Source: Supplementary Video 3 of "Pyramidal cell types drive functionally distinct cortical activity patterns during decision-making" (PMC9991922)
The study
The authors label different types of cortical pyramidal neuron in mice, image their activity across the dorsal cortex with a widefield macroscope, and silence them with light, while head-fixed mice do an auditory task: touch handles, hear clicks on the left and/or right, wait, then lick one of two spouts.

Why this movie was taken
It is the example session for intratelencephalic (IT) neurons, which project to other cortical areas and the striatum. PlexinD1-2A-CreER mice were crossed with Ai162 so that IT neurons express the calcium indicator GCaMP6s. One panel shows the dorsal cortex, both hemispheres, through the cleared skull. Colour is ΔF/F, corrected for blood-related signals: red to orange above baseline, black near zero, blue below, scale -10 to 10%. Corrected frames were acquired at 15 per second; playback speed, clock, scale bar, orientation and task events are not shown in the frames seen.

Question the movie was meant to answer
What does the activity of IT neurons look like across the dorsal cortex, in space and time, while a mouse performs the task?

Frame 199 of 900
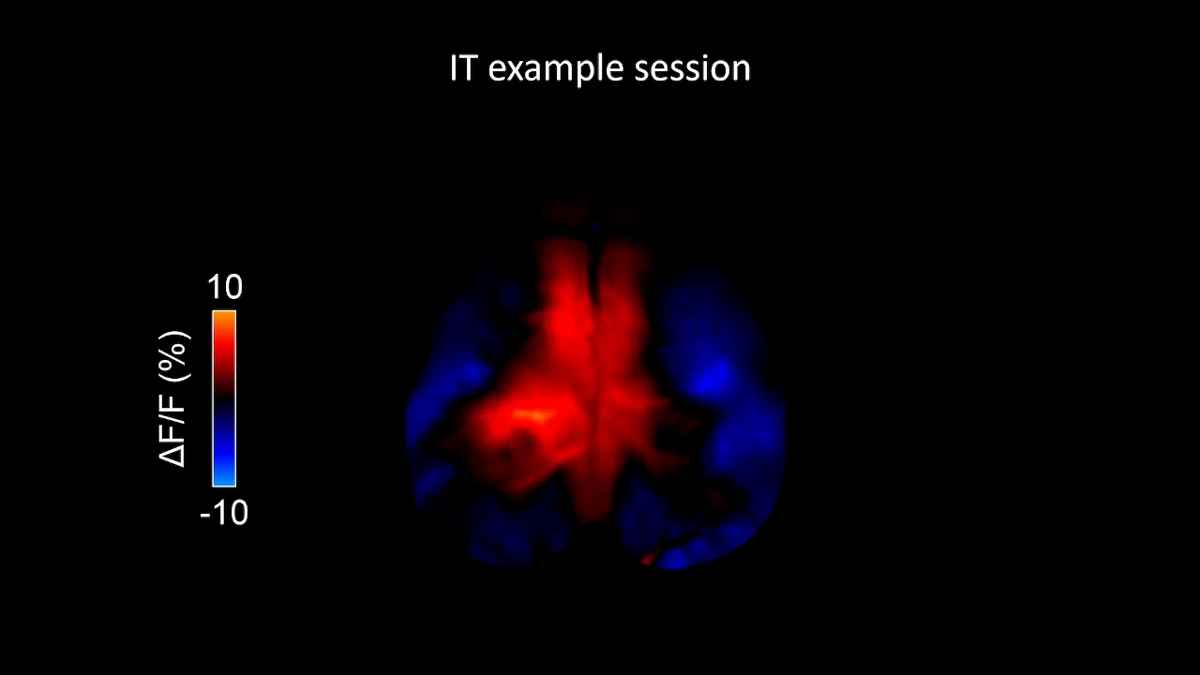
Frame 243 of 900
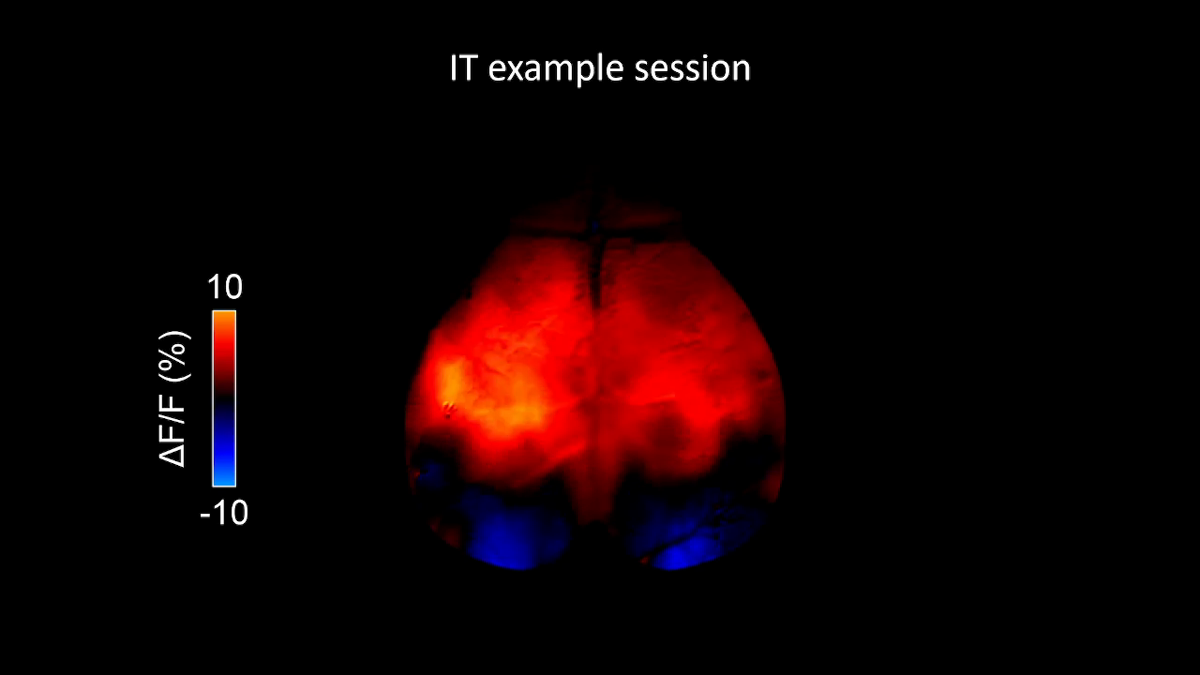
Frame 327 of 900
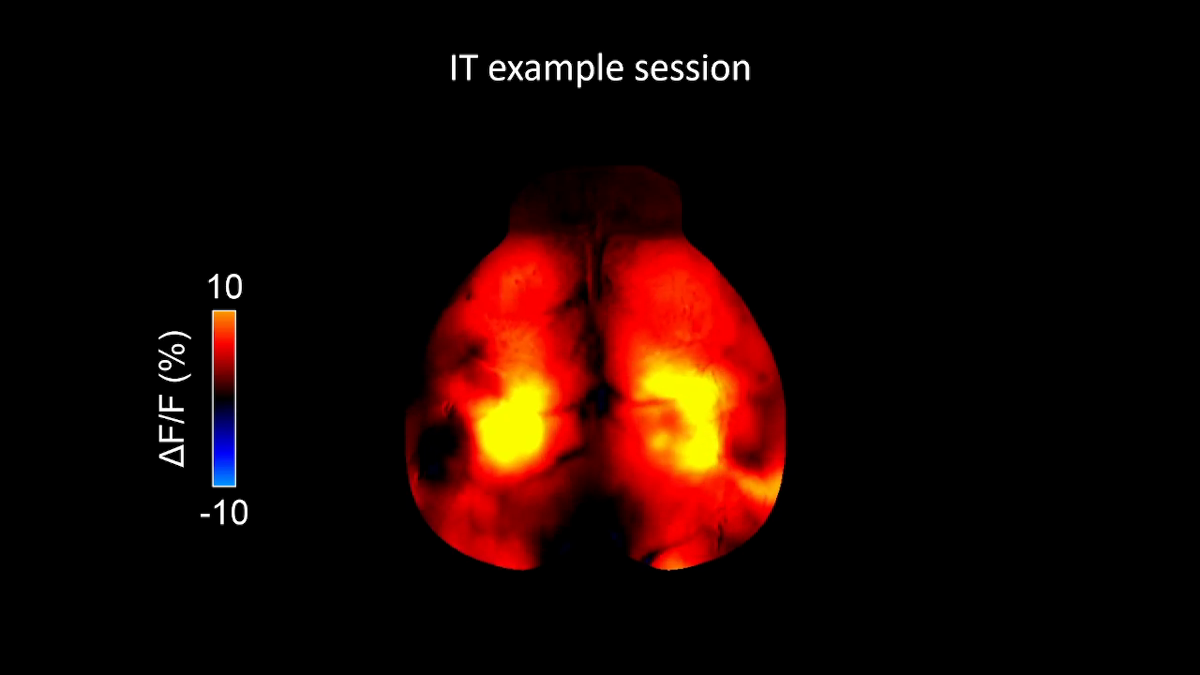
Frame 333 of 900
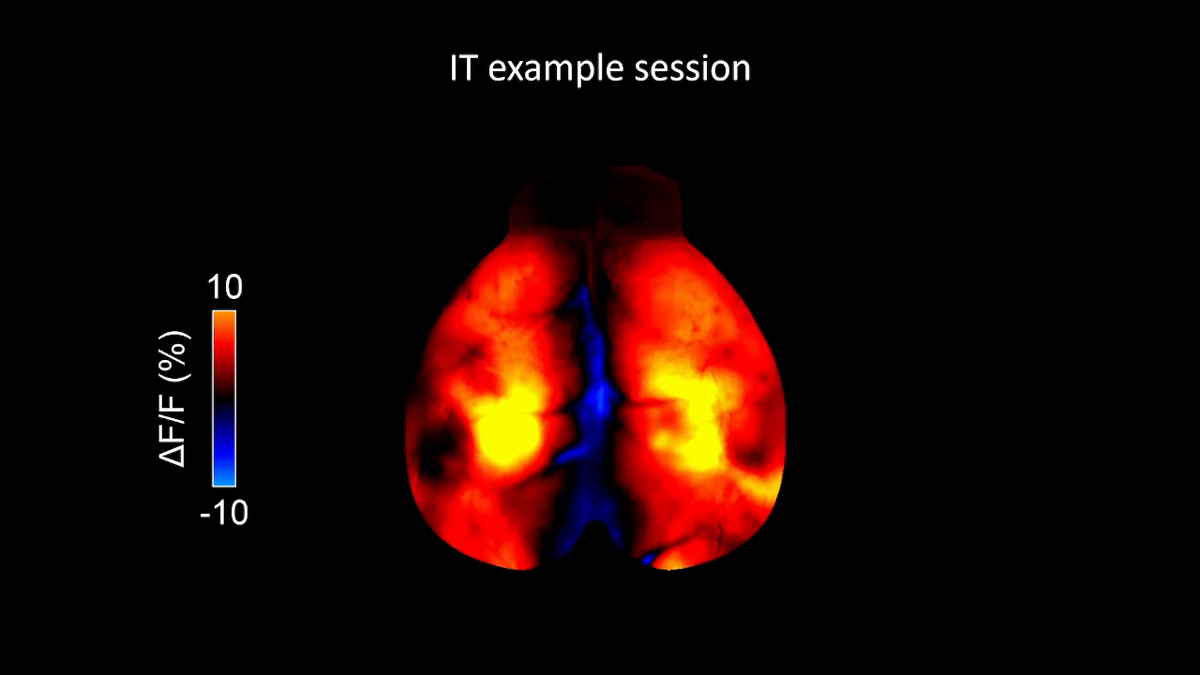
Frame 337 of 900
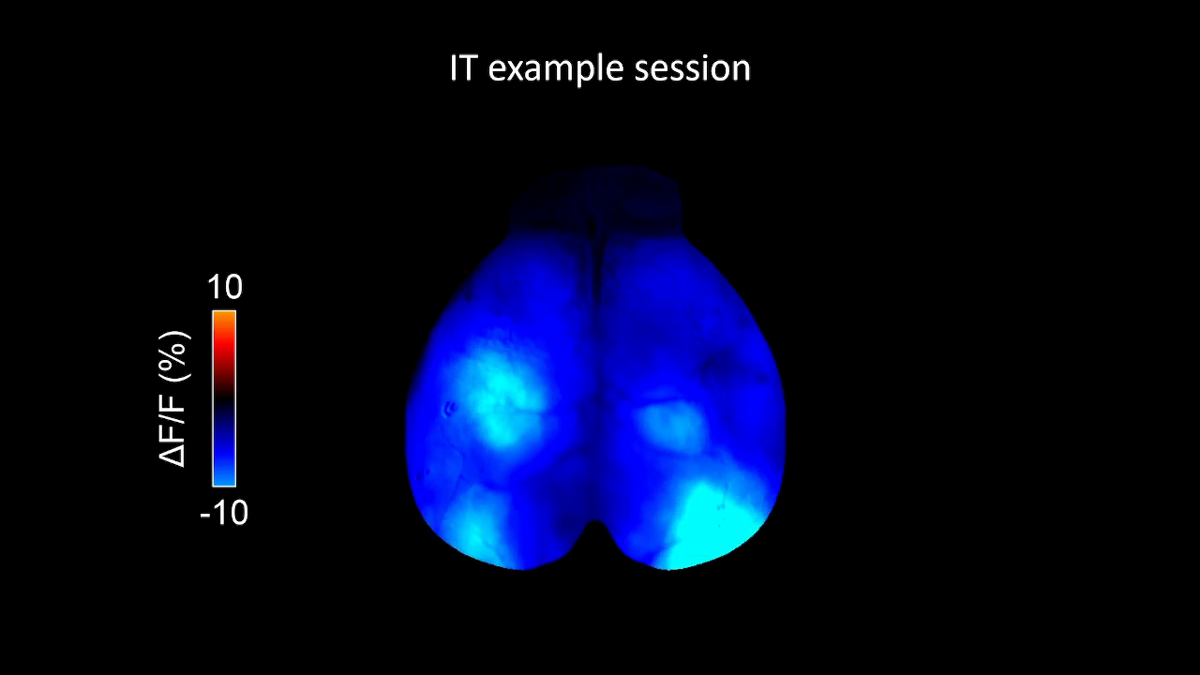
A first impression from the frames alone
One small IT domain is a hole in the first surge and a peak in the second. Seen: at nearly the same site there is a weak patch inside active cortex at 206, 243 and 308-333, a distinct low patch at 337, and then the strongest medial core at 601-619. Because it later reaches the top of the scale, poor expression or a fixed optical shadow cannot explain the hole. Inference: a body-part module was left out of, or inhibited during, one movement and selected in another, perhaps with lateral inhibition sharpening the edge. The notes mention a weak patch and a later core separately but do not link them.

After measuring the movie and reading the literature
One patch lags one surge, leads another
In one mouse, a roughly millimetre-wide patch on the right side of the cortex rose less than its surroundings in one large burst of activity and more than them in a later one, so it varies partly on its own, but the cause was not tested.

What could not be tested comes first: the movie has no behaviour trace, touch map or task clock, so which body part or event this patch serves is untested.

What is seen is a small site on the right, just behind the transverse line, that is lower than its surroundings in 1 of the session's 7 surges and higher, on average, in the other 6, two of them by less than 0.5% (three of the seven come only from Video 4). The movie is aligned to within 0.4 px, and the low point at 309-327 lies 2-3 px from the later peak's centre. At 309 the site reads 8.4% in a ring at 10.6%; at 619, 12.2% in a ring at 7.6%. The low core is not clipped, while parts of the ring and the 619 core are, so the contrast is if anything understated. Poor expression, drift and clipping alone cannot give that reversal.

The first account needs narrowing. The image jumps at 333-337 and 711-713, so hole and main peak lie in different stretches. The patch at 206 is elsewhere, and 337 is broader and opens the next stretch. The hole is closed only at 305-327 and open at 333. The deficit is nearly absent early in the surge (231-257, ratio 0.93) and clear at 271-309 (0.52), against 1.50 at 595-615. The site rises with everything else: core and ring correlate at 0.98-0.99 in each stretch, and only the slope changes, from 0.84 to 1.37 and 1.56. That is weaker drive, not shown inhibition. The same colour labels give values 1.33 times larger in Video 4, so percentages are relative.

My best reading is a hindlimb or trunk module with partly separate movement drive, since its rough position fits published hindlimb S1. The nearest rival is parietal area A, where IT cells give local, side-specific stimulus responses. Slow filtering across trial joins and blood residue are weaker.

Flips like this at other sites occur in all 3 independent movies and cover more cortex there (7-20% against 0.6%), so nothing here is special to IT cells. The paper says PT components miss fine IT features, and this is an example: the original has a hole at Video 4 frame 265 (-1.9) and the PT reconstruction does not (+2.2). Averages in Fig. 3 show no hole, and no opened figure plots the reversal. LocaNMF work already separates several local signals in limb S1. What is left as new is one event in one mouse.

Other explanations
(1) Parietal (area A) or side-specific sensory or choice activity instead of a body-part module, 18%. For: IT stimulus responses are local in area A and side-specific (Fig. 5b-d), and IT choice weights show small patches of opposite sign in somatosensory and parietal cortex (Fig. 6c). Against: plotted stimulus kernels are small beside movement variance. Not separable without atlas alignment and event times.
(2) Processing, 9%: 0.1-Hz zero-phase filter over trial joins and 200 SVD components. For: core minus ring drifts from about +2 near frame 100 to -2.4 by 330. Against: the faster 271->309 step shows it (ratio 0.52), and a time filter does not by itself draw a sharp spot.
(3) Blood, vessel or motion residue, 6%. For: dark line at y about 402 touches the site; midline is negative at 257 and 333. Against: same depth at 309 with midline +6.6%; shift <=0.4 px.
(4) Active or lateral inhibition, 7%. For: sharp closed low centre at 305-327. Against: the core rises (+7.6% 231->257, +1.8% 271->309); weaker drive suffices.
(5) Fixed poor expression or clipping alone: rejected (8.4% at 309, unclipped core; 12.2% at 619). Expression is also broadly even in IT mice (ED2).

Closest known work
Nearest: PMC7179949 (LocaNMF, opened at matched passages): several components per atlas region, including limb S1, and paw position decoded from S1. Same: partly independent local signals inside body S1. Left as new: only this event, one site low in one strong surge and high in another in IT cells of one mouse.
PMC9991922 (source, opened): same data; subregions within areas, area A side-specific IT responses; not this reversal.
PMC10097678 (opened at matched passages): coordinates of forelimb, hindlimb, whisker S1 and widefield forelimb maps; another mouse line, no such hole in the passages read.
PMC9620742 (not opened, search abstract only): movement-specific signals across layer 5 classes in motor cortex.

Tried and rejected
Fixed expression or clipping alone. Drift. Midline blood signal. Bounding-box placement in Video 4 was off and is not used; affine fit used instead, mean r 0.995. Mirror-site comparison at 309-327 unusable, left core clipped. PT reconstruction re-measured after the affine fit by shifting the right panel. Counting 206 and 337 as the same hole (rejected). 'Closed arch throughout' (rejected: open at 333). Searches did not return the 2019 movement-dominance paper.

